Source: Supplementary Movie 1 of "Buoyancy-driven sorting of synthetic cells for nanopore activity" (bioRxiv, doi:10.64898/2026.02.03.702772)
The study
The authors work with giant unilamellar vesicles (GUVs), cell-sized synthetic lipid vesicles with no living cells involved. In these experiments the GUVs are filled with raffinose, a heavier sugar, and placed in a medium containing glucose, a lighter sugar. Some are incubated with α-hemolysin, a bacterial protein that forms membrane pores passable by small molecules.

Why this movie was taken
It is a proof-of-principle test with two separately prepared populations mixed 1:1. Orange: GUVs without α-hemolysin (99 % DOPC, 1 % Atto550-DOPE). Cyan: GUVs with α-hemolysin (99 % DOPC, 1 % Atto488-DOPE). Both colours are membrane dyes. The mix is in a 400 µm high channel that was stored upside-down before imaging on a lightfield microscope (Zeiss LSM 910 Lightfield 4D). The view is a composite 3D reconstruction over time; box size 1400 × 1400 × 400 µm. The time interval, total duration and α-hemolysin concentration are not stated for this movie, and no clock is visible in the supplied frames.

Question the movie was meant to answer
How are the GUVs of each population distributed over the height of the channel, and does this change with time?

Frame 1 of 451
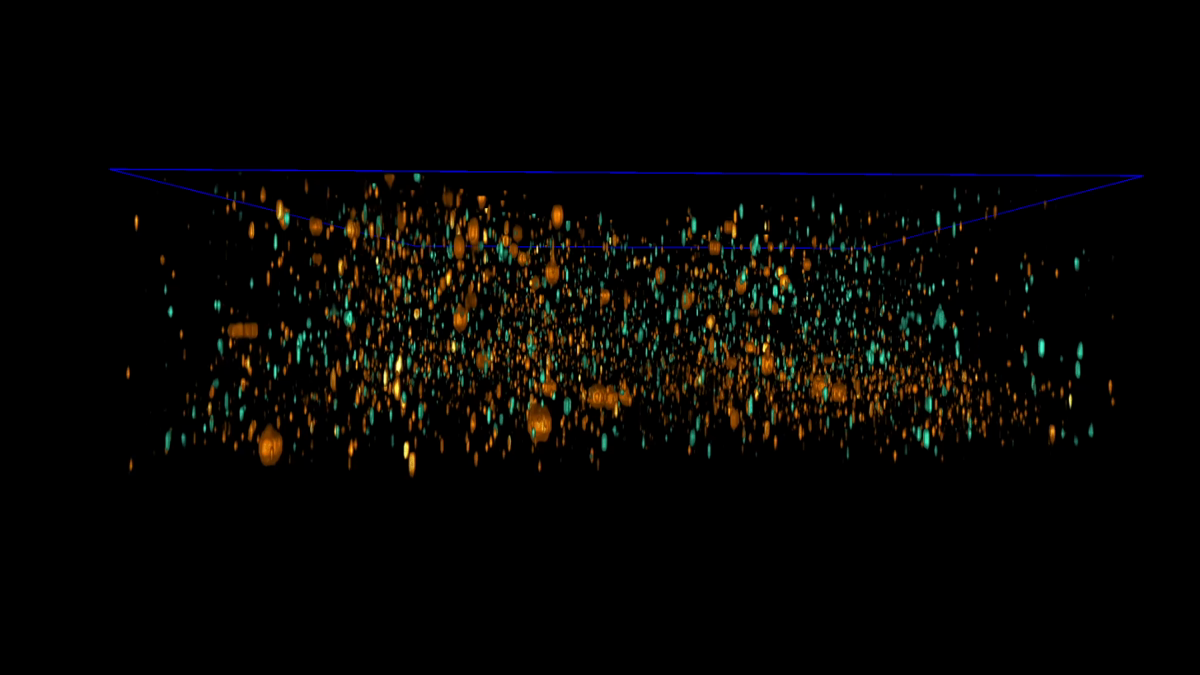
The system is two populations of GUVs, each a closed DOPC bilayer around a raffinose solution, suspended in lighter glucose medium. An intact bilayer passes water readily but holds back sugars, so a sealed GUV keeps its dense cargo and should sink, larger ones faster because settling speed rises with radius squared. In other work, α-hemolysin assembles into heptameric pores about 1.4 nm wide at their narrowest (PMC3913706), enough for both sugars to cross. Exchange down their gradients should erase the density difference and thus the drive to sink. Upside-down storage should have gathered dense GUVs at what is now the ceiling, so the test is whether only the Atto550-labelled, pore-free GUVs fall after inversion. The pores themselves are unlabelled; Atto488 marks only the population that received the protein.

At this moment the populations are intermingled, with both dyes from near the ceiling outline down to the lowest GUVs and no clean layering. Most of the largest vesicles are pore-free, some high and some low, while small pore-free GUVs look denser low on one side; sinking may already have begun. A few bright vesicles already carry both dyes, so they are stuck pairs or have exchanged lipid, and their dye does not say whether they hold pores. The perspective view mixes height with depth and makes distant GUVs look small, and one frame shows no motion. Vertical elongation is probably optical blur, not vesicle deformation.

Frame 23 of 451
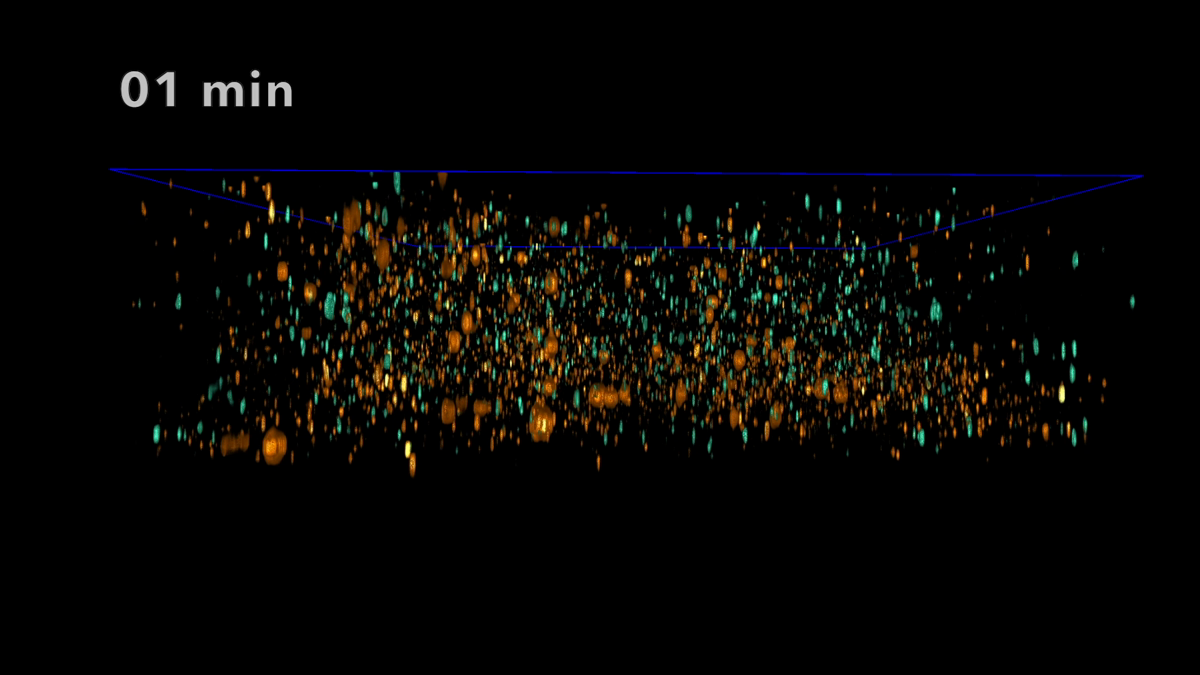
The pore-free GUVs are sinking, as sealed raffinose-filled vesicles should. Several large Atto550-labelled vesicles drop steadily along nearly vertical paths. One cluster at the channel's edge falls from mid-height to near the lowest vesicles, and others descend from just below the ceiling. The biggest ones already at the bottom barely move, so they are probably resting on the floor.

The α-hemolysin-treated GUVs show no comparable descent. A large Atto488-labelled pair comes into view beside the falling vesicles and stays at almost the same height, sinking only slightly at the end. These treated vesicles are large enough that small size alone is an unlikely explanation. Their hovering therefore fits raffinose–glucose exchange through pores having removed most of the density difference, though the sugars are not measured here.

Small GUVs do something different: most of those that can be followed creep upward, about seven in ten of the treated ones and nearly as many of the pore-free ones. Because both dyes share this rise, the fluid itself is probably moving up between the large falling vesicles, and the smallest sealed GUVs are too light to resist it. The populations therefore still overlap.

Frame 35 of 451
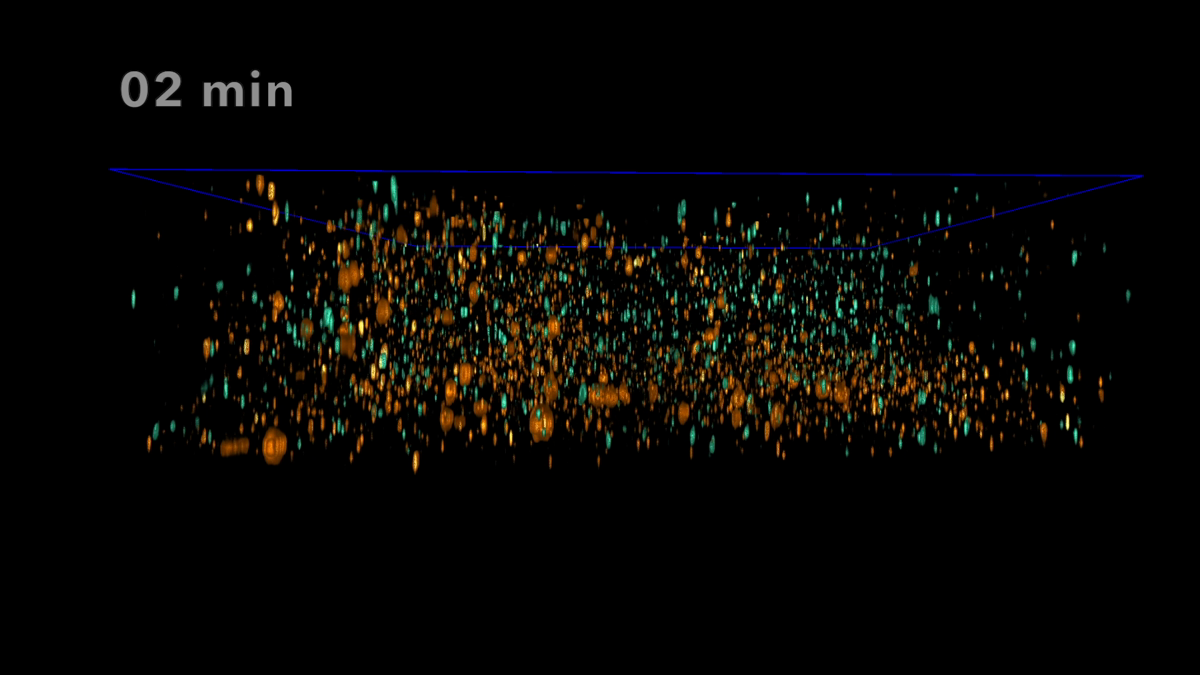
Sealed, pore-free GUVs keep settling, and they now overtake treated vesicles. One large Atto550-labelled group starts slightly above a large Atto488-labelled GUV and ends clearly below it, while the treated vesicle drifts down only slightly. Three-dimensional depth is hidden in this view, but contrasting trajectories still argue against a common downward flow. Other big pore-free vesicles fall nearly vertically, while those already lowest stay put, as expected once the floor bears their weight. The abrupt steps come from repeated volumes in playback rather than bursts of sinking.

The populations are beginning to separate by height: small pore-free GUVs form a denser lower band, with more treated ones remaining above it, most clearly away from the falling large vesicles. Treated GUVs also persist low down, which fits near-neutral density, since loss of the sugar contrast removes sinking without making vesicles float. A few pore-free GUVs linger near the ceiling, perhaps small or stuck there.

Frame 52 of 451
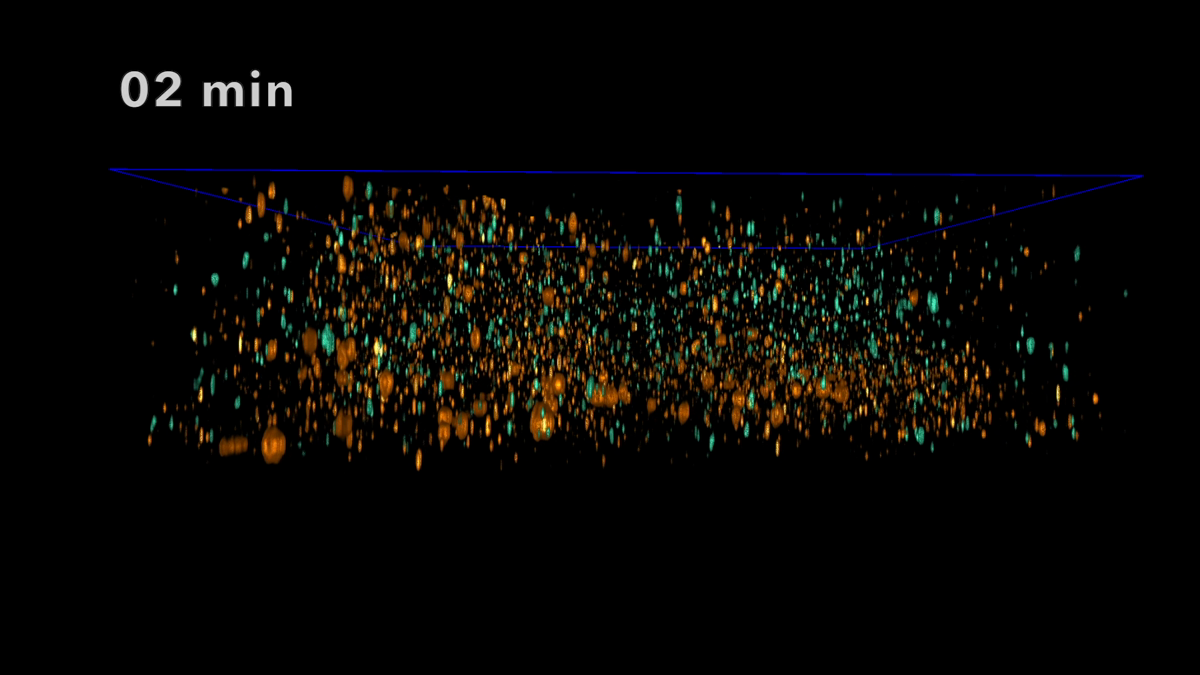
The sealed GUVs continue to sink under their raffinose load, and a second large pore-free cluster passes a large treated GUV. The Atto550-labelled cluster starts well above its Atto488-labelled neighbour and ends slightly below it, moving roughly four times as far. Other big pore-free vesicles fall by similar distances. The treated GUV also sinks perceptibly, so its density contrast is probably reduced rather than fully erased, although fluid dragged down by the falling cluster could contribute. Most smaller treated GUVs, by contrast, creep upward, about seven in ten of those that can be followed.

Several large pore-free GUVs remain fixed at different apparent heights. In this perspective view they are probably resting on the floor at different depths, so the denser lower band I described earlier may partly be vesicles already settled toward the rear, not only small ones still sinking. Treated GUVs remain abundant above that band. A large pore-free GUV also comes into view just below the ceiling, perhaps a late arrival from above, so clearance of the top is incomplete.

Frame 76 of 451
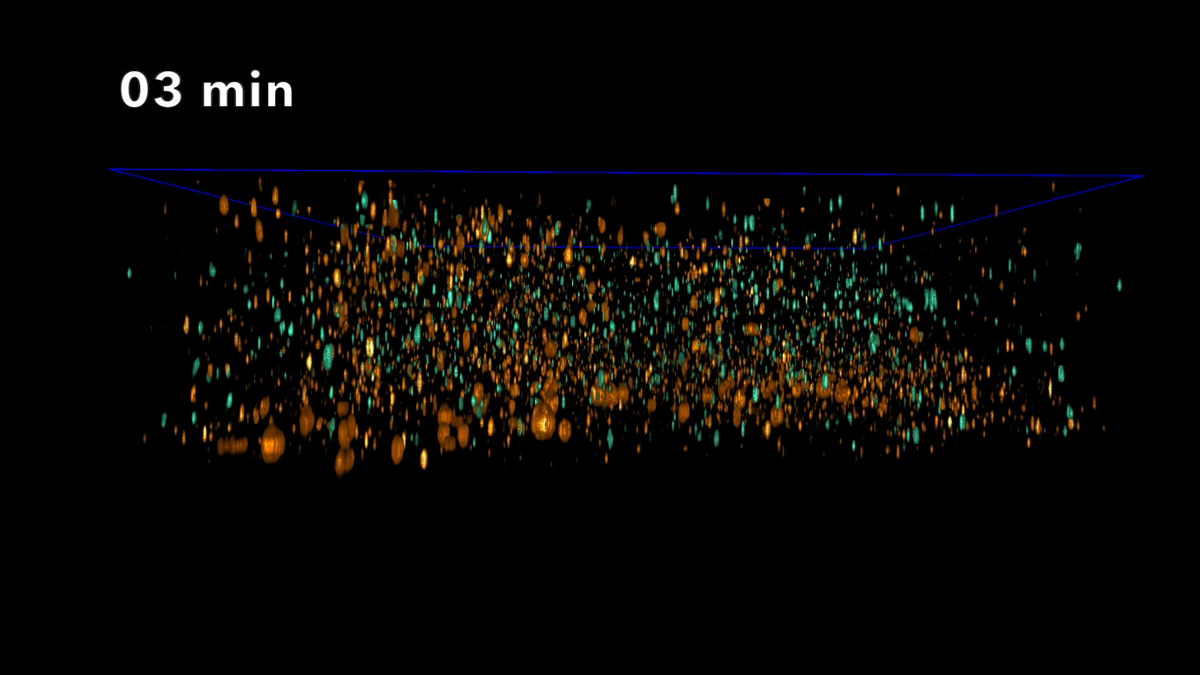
Gravity is sorting the GUVs by what their membranes retain. In the clearest comparison so far, a large pore-free GUV and a similarly large α-hemolysin-treated GUV start side by side at almost the same height. The sealed one then falls four to five times as far, which fits retained raffinose pulling it down. The treated one still creeps downward after the earlier cluster has passed, so wake drag alone is less likely and a residual density excess more plausible. A smaller treated GUV nearby hardly moves, perhaps because of its size or more complete sugar exchange through its pores.

The lowest falling pore-free cluster descends, then stops around the change to 03 min and stays there, with other sealed GUVs approaching from above. This supports the floor, rather than lost density, as what halts large sealed vesicles. Pore-free GUVs remain throughout the upper channel, so separation is far from complete.

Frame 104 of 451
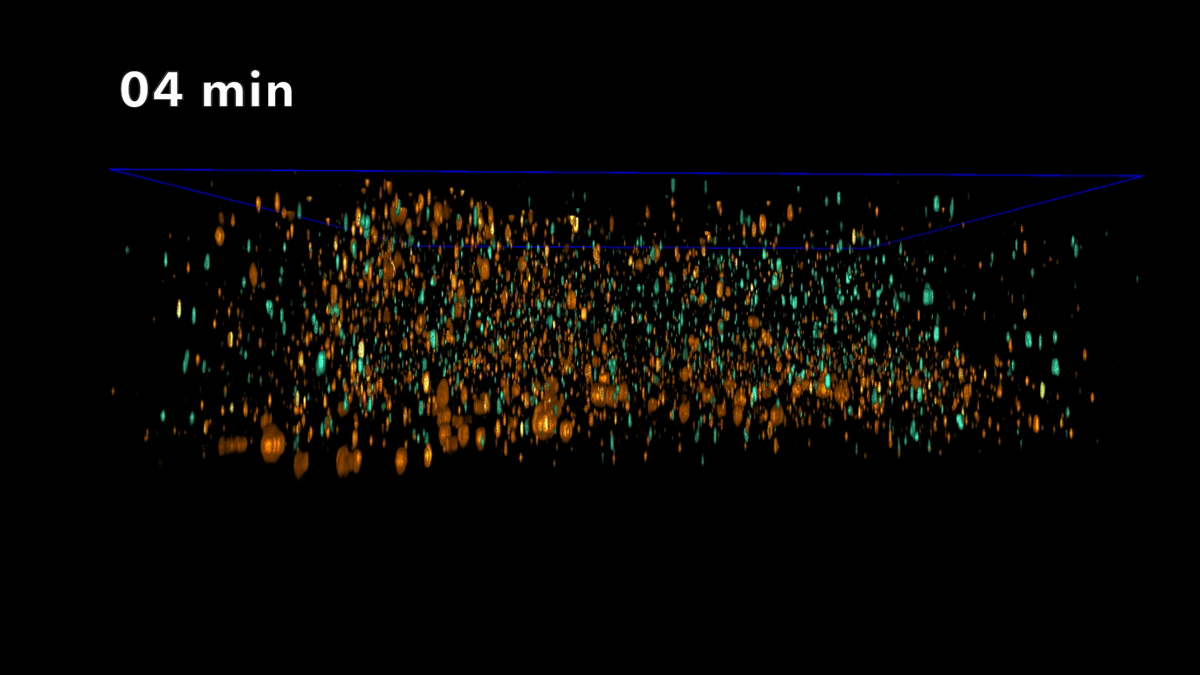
Retained cargo keeps pulling the sealed GUVs down, and another pair shows how strongly the populations differ. A pore-free GUV appears beside a smaller α-hemolysin-treated one at almost the same height, then drops through roughly the lower quarter of the visible suspension to a group of settled pore-free vesicles. The treated GUV hardly moves. Its smaller size contributes, but the near-absence of drift still fits sugar exchange having removed most of its density excess. Other sizeable treated GUVs also hold their height, or sink only slightly.

The floor again ends a fall: a large pore-free GUV near the channel edge descends, stops around the change to 04 min and stays put beside others already settled. Sealed vesicles are therefore building a bottom layer, though depth hides whether any rest on one another.

Large pore-free GUVs still descend from near the ceiling, so supply from above is not exhausted. Treated GUVs are most conspicuous in the middle and upper channel on the side with fewer late-falling pore-free vesicles; elsewhere the populations remain mixed.

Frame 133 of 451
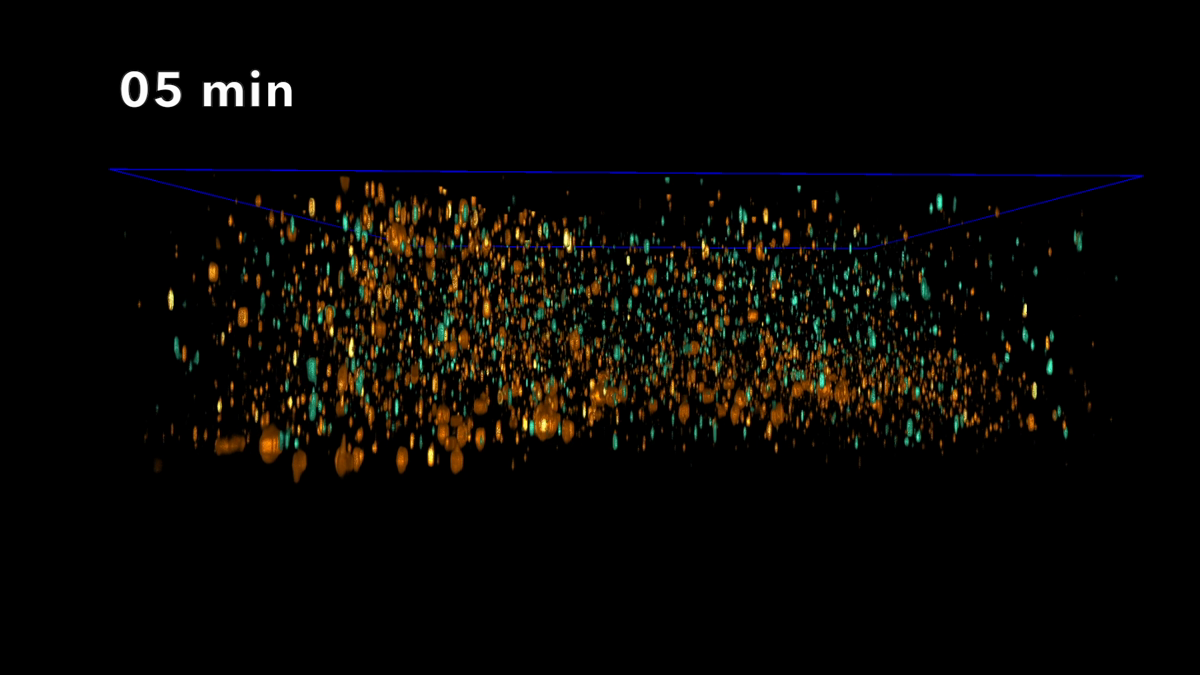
Sealed GUVs go on falling under their raffinose load, while similarly large α-hemolysin-treated GUVs nearly float. Toward the edge of the suspension, one pore-free vesicle sinks five to six times as far as a treated vesicle of roughly equal size. Both drift sideways toward the edge by similar small amounts, so they probably share the same weak horizontal flow and differ mainly in weight. That treated vesicle is the large one followed since the start, and its own sinking has slowed steadily from about 02 min to a creep, while sealed vesicles at the same height keep their pace. It may be losing its last raffinose through pores as we watch, though weakening drag from passing vesicles could contribute. A second large treated GUV comes into view lower down and also holds its height without joining the bottom layer.

The large pore-free GUV that had dropped onto the outline of the settled group passes in front of it and comes to rest nearer the viewer, so it had not landed before. Large pore-free GUVs already at the floor stay put. Below the ceiling, one of the largest pore-free GUVs descends more slowly than those near the edge, perhaps because it lies farther away or is crowded by neighbours. Sealed vesicles are therefore still in transit, and sorting remains incomplete at 05 min.

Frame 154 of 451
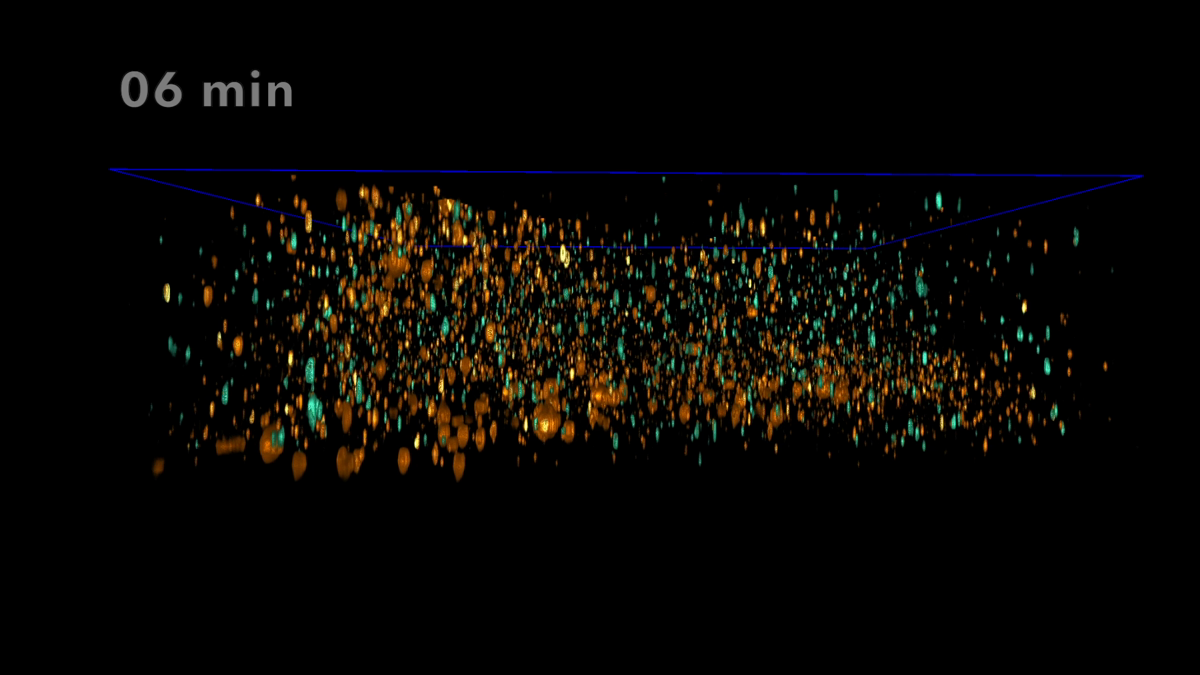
Sealed GUVs keep falling past treated ones, and a close trio shows the contrast well. A large pore-free GUV starts between the heights of two similarly large α-hemolysin-treated GUVs and drops to the level of the lower one or slightly below. The upper treated vesicle holds its height and the lower one sinks only slightly, gaining bulk late, probably because another treated GUV drifts alongside. Near-floating neighbours of this size again fit sugar equilibration through pores rather than small size.

The largest pore-free GUV under the ceiling also descends steadily, and another enters through the top of the imaged volume around 06 min, so sealed vesicles are still arriving from above. Those on the floor stay put.

One bright vesicle at the edge does not sink and even rises slightly. It carries both Atto550 and Atto488, so it is not a clean member of the pore-free population. It may be a treated GUV that has picked up lipid from a pore-free one, or a stuck pair, and its lack of weight is no evidence that a sealed vesicle leaked.

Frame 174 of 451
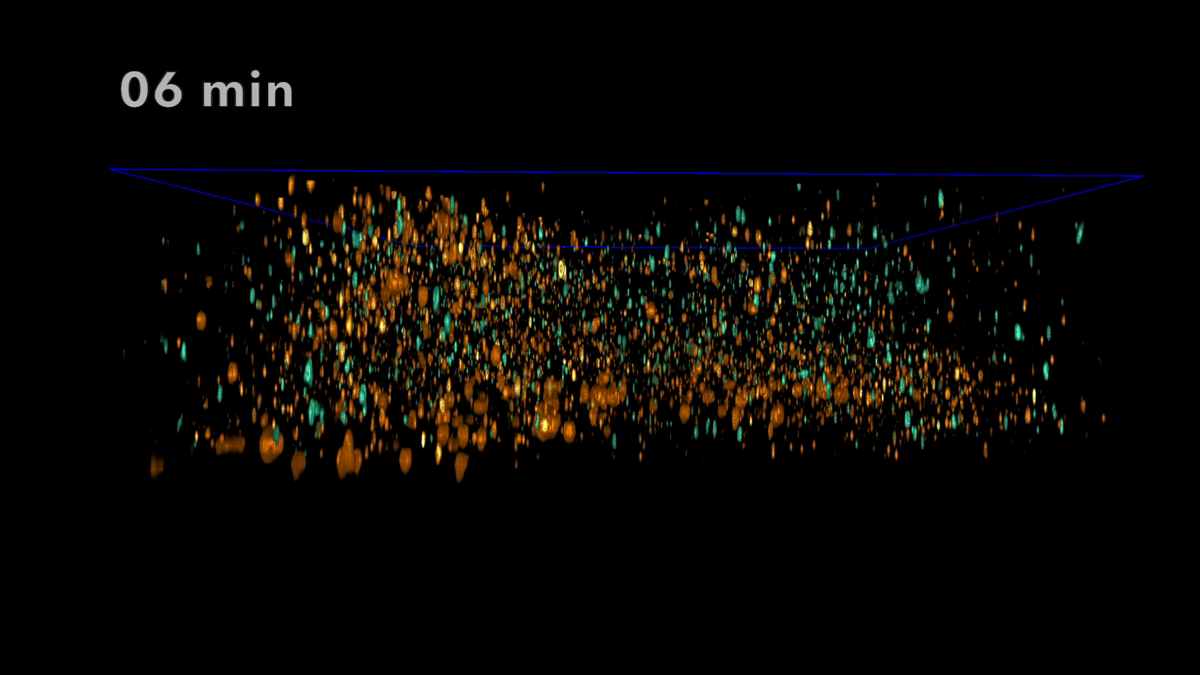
Sealed GUVs keep sinking past near-weightless treated ones, now in the crowded upper channel too. A large pore-free GUV below the ceiling starts above a slightly slimmer α-hemolysin-treated neighbour and ends level with it. That neighbour and another treated GUV just beneath creep upward by up to about a quarter as much, so the crowd is not carrying them down. This again fits pores having let the sugars equilibrate, with retained raffinose driving the sealed vesicle; weak upward flow or slight buoyancy could supply the lift.

Lower down, a big pore-free GUV falls steadily beside the treated pair noted earlier, whose upper member stays put and whose lower one sinks barely at all. The sealed GUV ends against the outline of a vesicle already on the floor; it may be stacking on top or passing in front or behind.

The clump of large pore-free GUVs near the ceiling also descends, more slowly than its single neighbour, and further sealed vesicles enter at the top. The bottom layer is thus still growing, and sorting remains incomplete at 06 min.

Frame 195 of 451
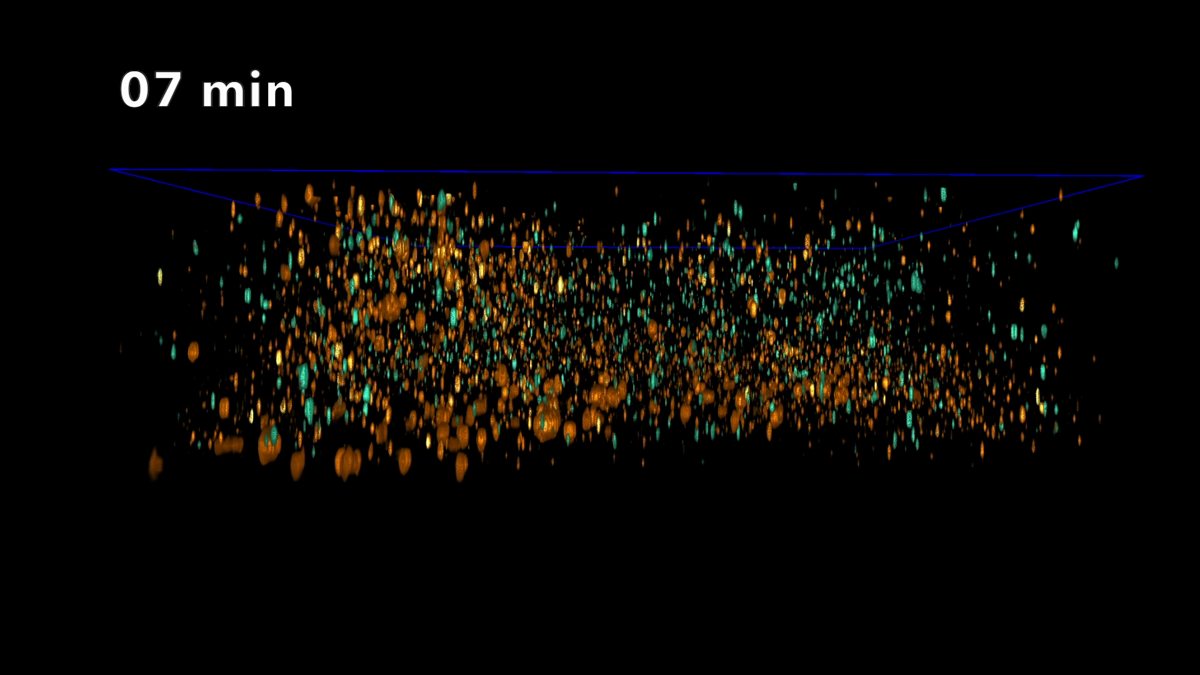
Sealed GUVs keep sinking through the crowded upper channel, and their treated neighbours again stay behind. A large pore-free GUV beside the slowly falling clump starts almost level with one α-hemolysin-treated GUV and above a second. It drops to the second one's level, while both treated vesicles creep upward by roughly a fifth as much. With no net weight from trapped raffinose, treated GUVs should only drift with the fluid.

The clump descends at about the same rate as this flanking vesicle and keeps its shape, so its members probably have similar settling speeds or adhere to one another. At the channel edge, a pore-free GUV falls to the level of a smaller treated one, and both drift sideways together.

The treated group low in the channel still hovers just above the settled layer. The vesicle at the edge that carries both dyes keeps rising slowly. It therefore moves like the treated population rather than like sealed vesicles. Pore-free GUVs remain below the ceiling at 07 min, so sorting continues.

